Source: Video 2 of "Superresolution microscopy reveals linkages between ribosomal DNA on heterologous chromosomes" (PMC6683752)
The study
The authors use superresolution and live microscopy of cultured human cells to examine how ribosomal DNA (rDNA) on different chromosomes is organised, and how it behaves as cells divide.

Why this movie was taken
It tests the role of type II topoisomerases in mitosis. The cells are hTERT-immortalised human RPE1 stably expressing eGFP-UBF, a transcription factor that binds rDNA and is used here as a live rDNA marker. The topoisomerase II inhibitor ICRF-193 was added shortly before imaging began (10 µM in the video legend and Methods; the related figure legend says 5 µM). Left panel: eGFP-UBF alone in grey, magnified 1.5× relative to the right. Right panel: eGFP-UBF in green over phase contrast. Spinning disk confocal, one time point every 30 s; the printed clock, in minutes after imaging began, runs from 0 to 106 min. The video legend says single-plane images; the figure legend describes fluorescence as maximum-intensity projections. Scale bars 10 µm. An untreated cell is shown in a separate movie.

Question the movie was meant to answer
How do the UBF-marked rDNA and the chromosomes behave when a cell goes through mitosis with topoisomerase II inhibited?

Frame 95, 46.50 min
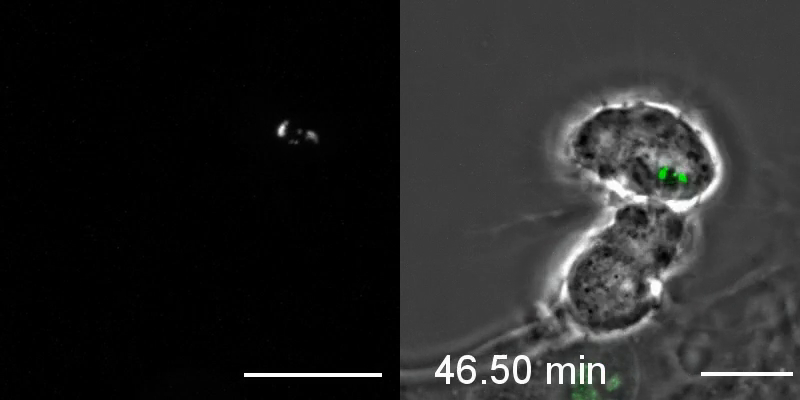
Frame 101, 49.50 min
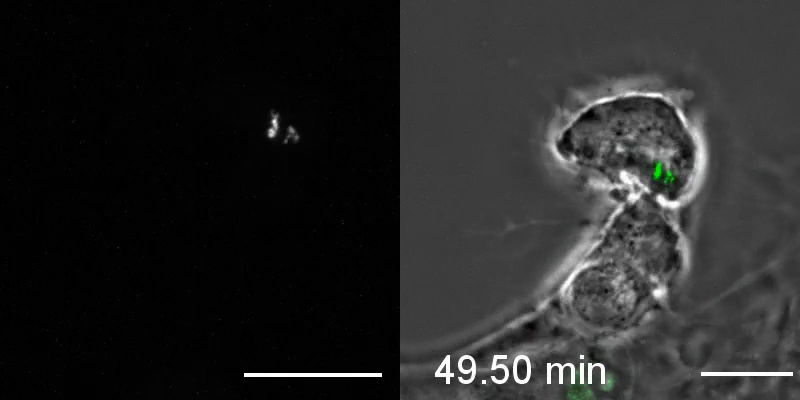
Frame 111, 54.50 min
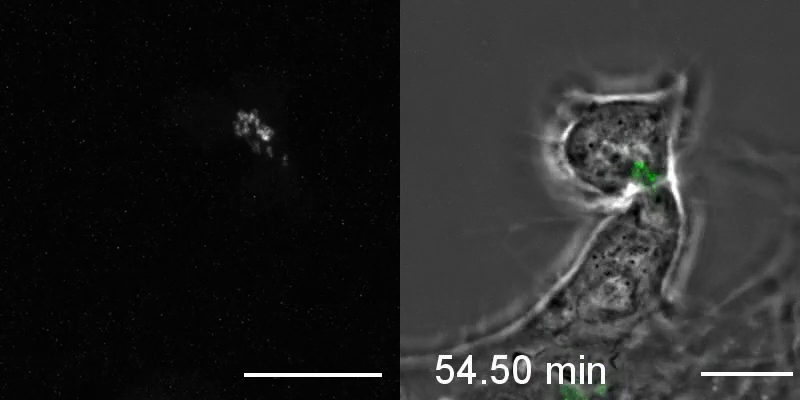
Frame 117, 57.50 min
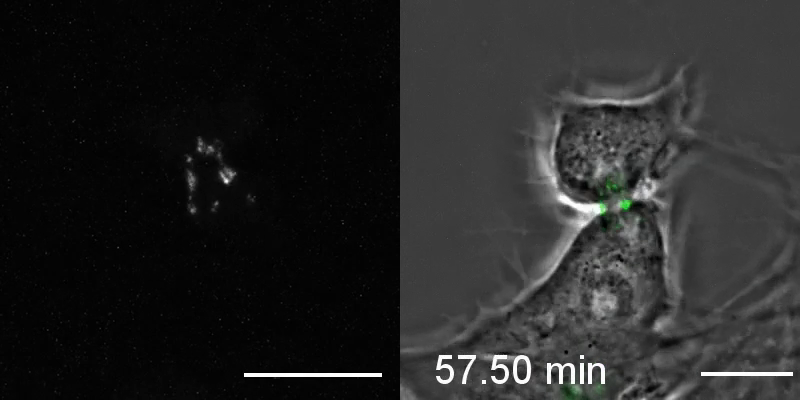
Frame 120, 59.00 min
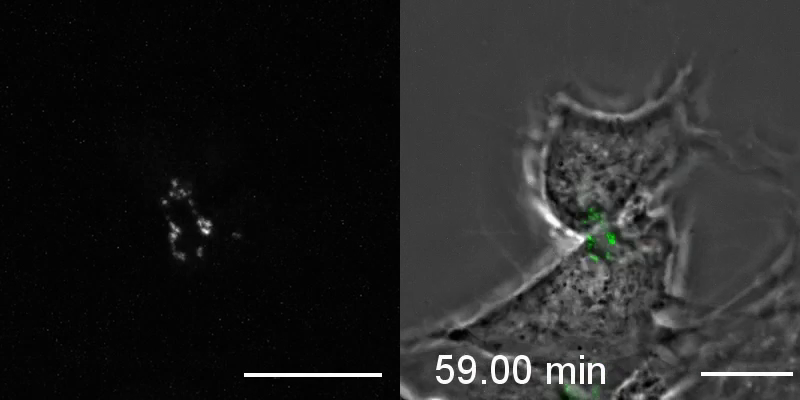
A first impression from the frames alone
Most visible rDNA enters the UBF-free daughter after the furrow has ingressed. Seen: at 46.5 min every visible UBF focus lies in one daughter and the neck is a thin contact. A weak trail points to the neck from about 51 min, foci lie on both sides by 57.5 min, and by 64-70 min the brighter group lies in the daughter that had none. Known: topoisomerase II failure should leave sisters linked and can trap chromatin in the furrow. Inference: a large share of the rDNA changed compartment late, when spindle forces should be gone, so partition may be set by respreading, cytoplasmic flow or a tether already crossing the neck. The background predicts failed segregation, not this return. The neck may instead have shifted over a stationary chromatin mass.

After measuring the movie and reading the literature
Late chromatin pull-back shares rDNA between daughters
In one dividing human cell with topoisomerase II blocked, all visible ribosomal DNA first lay in one daughter, and then somewhat more than half of it slid through a still-open neck into the other daughter; the one other drug-treated cell available did not do this.

The cause is untested, and the event is one cell: 1 of 1 filmed in ICRF-193, 0 of 1 in dexrazoxane, 0 of 1 untreated.

With topoisomerase II blocked, sister chromatids stay tangled, so an undivided chromosome mass meets a furrow that forms anyway. Here the mass went to the upper side as the furrow cut in. From 43.5 to 51 min all visible eGFP-UBF lay above the neck. The share below was 0.00, reached 0.51 at 57.5 min and about 0.7-0.8 at 59-66 min, and settled near 0.6. Depending on threshold the late share is 0.58-0.78 by intensity, and at low thresholds only 0.52-0.54 by area. 'Most' is thus a modest majority.

Display contrast changes frame by frame. After gain correction from fixed hot pixels, the lower daughter was at background before crossing, and from 53 to 59 min the upper side lost about as much as the lower gained. The total did halve earlier, between 46.5 and 52 min, for reasons I cannot settle. Foci can be followed stretching into a loop-like chain through the neck.

A neck sliding over stationary chromatin does not fit: between 54 and 59 min chromatin moved about 7 µm and the neck about 5 µm in the same direction. Overlap alone fails because the groups finish in separate nuclei.

The furrow was ingressed but not sealed. A measured gap across the division site is 0-2 px at 46-49 min and 17-28 px (2-3 µm) at 52-53.5 min. Against a simple opening-then-crossing account, the gap has narrowed to 5-16 px while most UBF crosses. The UBF-free daughter may also not be chromatin-free: phase-dark material and later UBF-free nuclear bodies lie there. I put tether plus reopening at 0.5; no DNA, membrane or microtubule marker was imaged.

The dexrazoxane cell straddled its furrow and split about evenly; the untreated cell separated at anaphase.

The paper reports failed segregation and rDNA trapped in the furrow. Fig. 9 A omits the one-sided stage and the crossing. Its eight fixed treated cells, in Figs. 9 B and S5 C, show rDNA spanning the furrow, none wholly one-sided. Furrow regression after ICRF-193 and recoil of tangled chromatin are known. What remains new is a single-cell sequence: one-sided, then partly returned. It shows that 'complete lack of rDNA segregation' does not describe where this cell's rDNA finally lay.

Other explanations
1. NECK MOVED OVER STATIONARY CHROMATIN (0.07). Against: from frame 110 to 120 the UBF centroid moved 64 px (7 µm) downward and the neck 46 px the same way. The chromatin overtook the neck. For: both moved, and the net relative shift in that window is only about 19 px (2 µm); by 126-134 the mean is 22-31 px below the line.

2. BOTH DAUGHTERS ALREADY HELD UBF (0.07). Against: corrected lower-side signal is at background, and upper loss balances lower gain between 108 and 120. For: the total is not constant, and the video legend says single-plane whereas Methods and figure legends say Z-stack projections. If single-plane, out-of-focus foci cannot be fully excluded.

3. OVERLAP OF FLATTENING DAUGHTERS (0.05 for the whole effect; 0.4 for exaggerating how closed the neck looked). Against: the groups end in separate nuclei on opposite sides of a visible boundary.

4. FLOW OR SQUEEZING THROUGH A REOPENED NECK WITHOUT A TETHER (0.25). For: opening precedes crossing and shapes change strongly. Against: strand-like stretching and leading foci; the bulk crosses after the widest gap.

5. RESIDUAL SPINDLE OR MICROTUBULE PULLING (0.1). Not testable; it is late, about 14-18 min after the cell elongates.

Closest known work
NEAREST: PMC6683752 (source, opened): same cell, drug and furrow trapping. Left as new: the temporary one-sided state and the late partial return.

PMC4686863 (opened by passages): PICH-K128A cells given ICRF-193 in mitosis, 35-40% of which abandon cytokinesis and become binucleate, >90% of these with a persistent ultrafine bridge. Same: topoisomerase II inhibition followed by furrow regression. Differs: no rDNA mass entering one daughter and returning.

PMC11830093 (opened by passages): SRBD1 loss lowers topo IIα on chromosomes; chromatids part briefly, then the masses 'collapsed together'. Same: recoil of tangled chromatin. Differs: no passage through an ingressed furrow in the passages read.

PMC12528419 (abstract only): nuclei joined by bridges are under tension. A possible force, in a later stage.

PMC8699595 (abstract only): abscission is delayed by chromatin in the bridge.

Ten searches, titles and abstracts only, gave no report of the return.

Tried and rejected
Late foci as a contrast artefact: gain varies 4-5-fold, but corrected lower signal is at background before crossing. Threshold choice as the cause: the direction holds at all four thresholds, though the majority shrinks to 0.52-0.54 by area. Splices: duplicates only at the ends, jump after most crossing. Field drift: small in usable patches. My own earlier by-eye neck opening of 4 µm: too large; measured 2-3 µm. My earlier claim that total UBF 'does not rise': too strong; replaced by the upper-loss/lower-gain balance. First clustering of Videos 1 and 3 caught the scale bar and was repeated. Repeat in dexrazoxane: not seen.

